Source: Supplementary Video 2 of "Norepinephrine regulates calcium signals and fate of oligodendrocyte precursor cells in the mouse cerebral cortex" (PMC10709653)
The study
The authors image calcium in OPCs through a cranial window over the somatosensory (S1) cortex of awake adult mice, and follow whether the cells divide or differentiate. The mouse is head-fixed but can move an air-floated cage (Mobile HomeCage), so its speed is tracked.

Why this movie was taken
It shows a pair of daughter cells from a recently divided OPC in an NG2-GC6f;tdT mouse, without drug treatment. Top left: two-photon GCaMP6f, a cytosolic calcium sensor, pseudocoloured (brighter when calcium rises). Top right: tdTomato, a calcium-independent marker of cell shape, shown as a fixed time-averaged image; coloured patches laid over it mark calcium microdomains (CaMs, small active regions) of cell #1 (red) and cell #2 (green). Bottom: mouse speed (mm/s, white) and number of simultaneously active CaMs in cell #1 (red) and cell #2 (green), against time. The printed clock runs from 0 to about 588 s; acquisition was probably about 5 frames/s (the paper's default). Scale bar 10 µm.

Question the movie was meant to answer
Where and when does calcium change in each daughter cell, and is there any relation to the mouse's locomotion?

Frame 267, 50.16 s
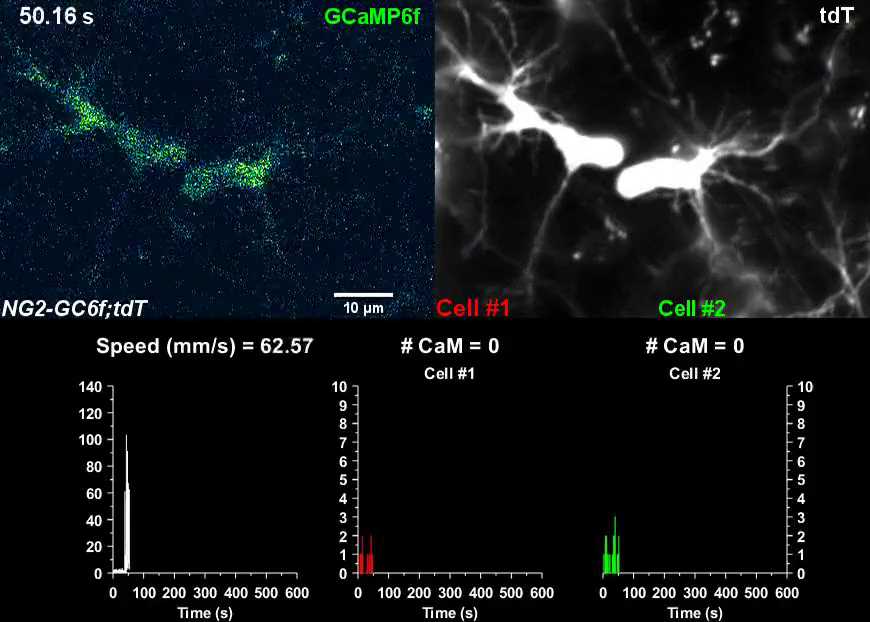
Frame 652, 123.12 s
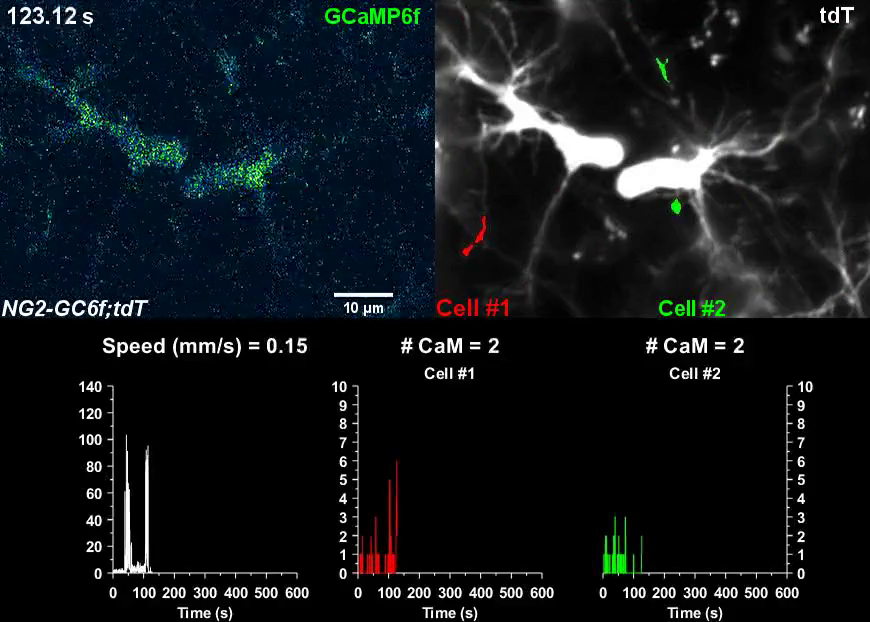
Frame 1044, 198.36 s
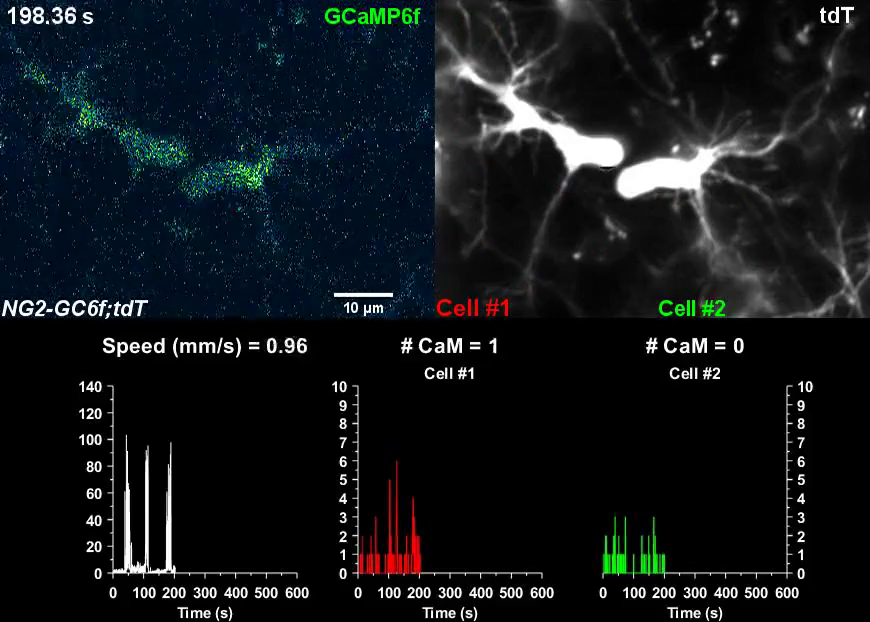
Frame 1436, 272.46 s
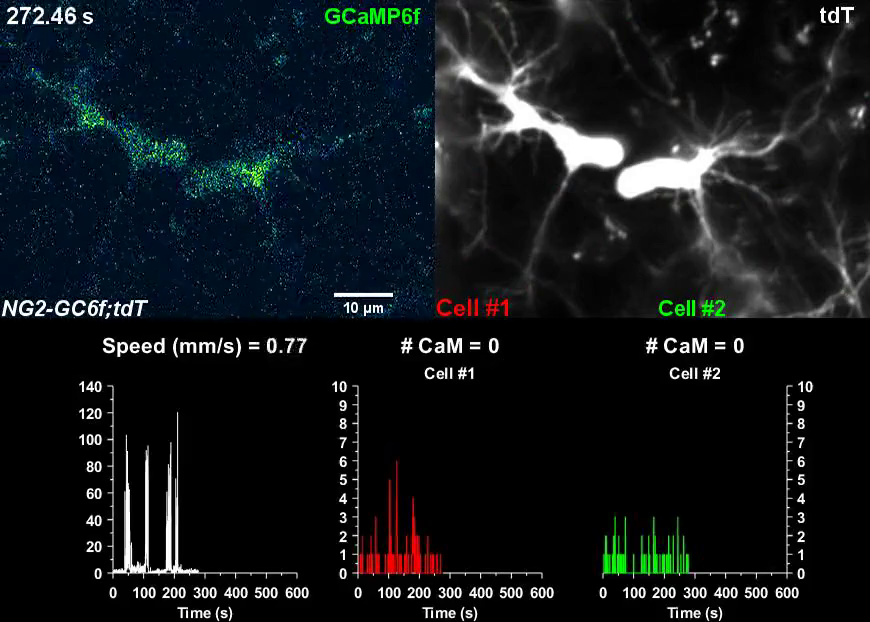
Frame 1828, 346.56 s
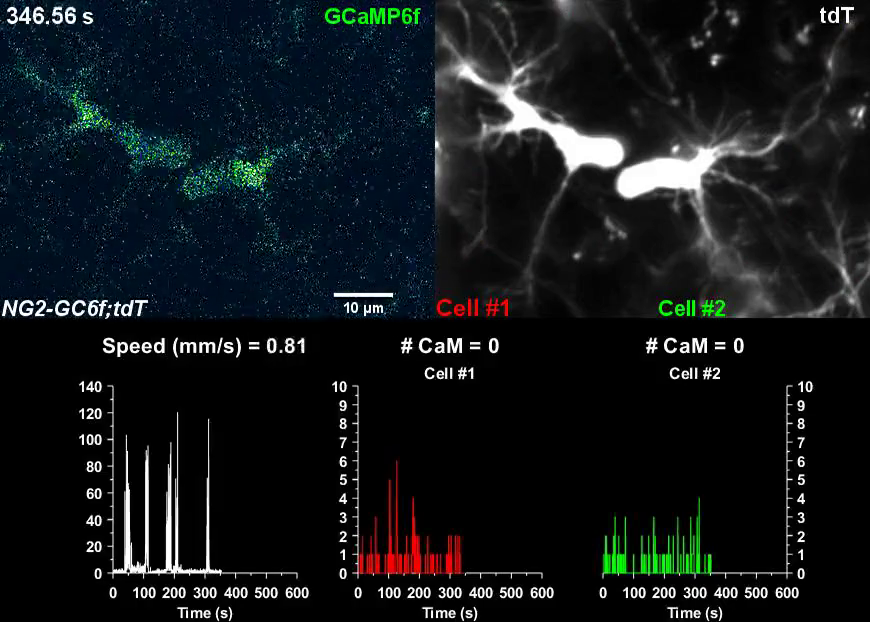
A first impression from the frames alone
Cell #1 returns to one distal branch as a fixed calcium hotspot throughout the recording. In the frames, almost the same elongated patch is marked at 123.12, 319.20 and 588.24 s. The notes record the branch in at least nine episodes from about 7 to 586 s, both at rest and around runs. Random openings across a large arbor would be unlikely to pick one stretch so often. Inference: the branch may hold clustered receptors, channels or stores, or touch one busy axon. The return after each silence suggests a lasting structure. The fixed time-averaged tdTomato image does not prove that this branch belongs to cell #1.

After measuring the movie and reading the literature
One thin branch keeps firing in daughter cell
In a newly divided oligodendrocyte precursor cell in an awake mouse, one roughly 4 µm² stretch of a thin distal branch produced 10 of the cell's 40 marked calcium episodes and was its busiest site in both halves of a ten-minute recording, with no clear link to running.

Oligodendrocyte precursor cells (OPCs) signal with small calcium events in their processes. The first reader noticed that one daughter cell kept lighting up the same distal stretch.

What cannot be tested here comes first: why the stretch is active (stores, channels, receptors or an axon), whether it lasts beyond ten minutes, and, from a single plane, whose branch it is.

The observation holds. One region of about 4 µm² below cell #1 has 10 of the cell's 40 marked episodes, over 17 regions; no other has more than 4. The software uses a fixed region map, so the identical outline proves nothing. The raw GCaMP panel does: the stretch brightens sharply about nine times, and a scan ignoring the overlay finds its highest count here at four thresholds, by a small margin (8 against 6 at the main one). The image was stable and the soma did not rise.

Is it more than chance? The maximum has P = 0.001, or 0.013 with strict merging. Because the site was chosen after looking, I split the recording: the busiest site of the first half is also the busiest of the second, 5 of 24 episodes against 1.4 expected (P = 0.012). Against this, an area-weighted test of the maximum is not significant, and thick processes would hide events of this size (15-51% recovered, against 87% at equally dim sites). The claim is limited to thin branches.

The stretch is continuous with a thin process rising to cell #1, and the signal spreads along it, so it probably belongs to cell #1. Four of nine episodes lie near running, as chance would give (P = 0.37).

In other cells, the busiest site was the same in both halves in 3 of 3 OPCs (cell #1, cell #2, Video 1) but not in the one premyelinating cell. Overall unevenness beat chance in only 2 of these 4. The sisters do not differ significantly (P = 0.23).

The source paper treats microdomains as independent units with average rates; this site's rate is not extreme. It plots recurrent sites (Fig. 2i; Supp. Fig. 2d; Supp. Fig. 5c) without naming hotspots in the passages read. Repeated events at fixed sites are known in cultured oligodendroglia without neurons, and hotspots beyond random placement in cortical astrocytes. An axon is therefore not required.

Conclusion: a real, modest hotspot in one cell, cause unknown; a new case of a known kind.

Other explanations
1. Fixed-map artefact. Explains the identical outline, not the count or the raw peaks. As a full explanation about 5%.
2. Detection bias. Rejected against equally thin sites (87% recovery); not rejected against thick processes (15-51%). About 12%.
3. Chance among regions. P = 0.001-0.013 for the maximum, and P = 0.012 / 0.0016 in the held-out halves; the area-weighted maximum cannot reject it. About 8%.
4. Motion or focus. In-plane shift at most 0.8 px, localized brightening; z-motion not measurable. About 2%.
5. Locomotion or norepinephrine drive. 4 of 9 near runs, P = 0.37: no excess, though nine events cannot exclude a weak one. Not the main driver.
6. Process of another cell. Continuity and signal spread argue against it. About 15%, independent of whether the hotspot is real.
7. One active axon or synaptic cluster. Allowed, untested. In the source, TTX did not change CaMs/min or event frequency in slices, while glutamate and GABA blockers lowered frequency only partly (Supp. Fig. 5); these are cell averages, not per site.

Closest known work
Nearest: PMC7438061 (opened in passages): cultured oligodendroglia have spontaneous local transients at discrete process sites and 'each site often exhibits multiple sCaLTs', without neurons. Same: repeated firing of one small process site. Differs: culture, no test of unevenness in the passages read.
PMC8827655 (opened in passages): mouse cortical astrocytes in vivo have calcium hotspots beyond simulated random placement, at rest and run, similar over days. Same phenomenon and kind of test; different cell type.
PMC10709653 (source): plots recurrent OPC CaMs without naming hotspots.
PMC5052029 (opened in passages): NG2 cell dendrites generate local calcium signals on synaptic input in slices; evoked.
PMC13655019 (review, opened in passages): cites Li et al. 2024 (Nat Neurosci) on zebrafish OPC synapses and calcium; that paper, and Lu et al. 2023, cited in the review file, were not found by search and not read.
PMC10644703: title and abstract opening only.
Left as new: the reuse test itself for OPC sites in awake mouse cortex, including one daughter cell.

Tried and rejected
- Difference between sisters: not supported (P = 0.23 and 0.11).
- Identical patch shape as evidence: rejected, the map is fixed.
- Locomotion coupling: P = 0.37.
- Motion and soma-wide events: rejected.
- Absolute-brightness ranking: bright soma and primary processes cross the threshold constantly, so it says nothing there.
- Small regions (8-20 px): raw signal does not support their marks well; those above the size limit stay in the denominator.
- Video 6 as a test without axonal firing: only 8 sampled episodes.
- First green frame count (413) was inflated by speckle; component size limits were used instead.

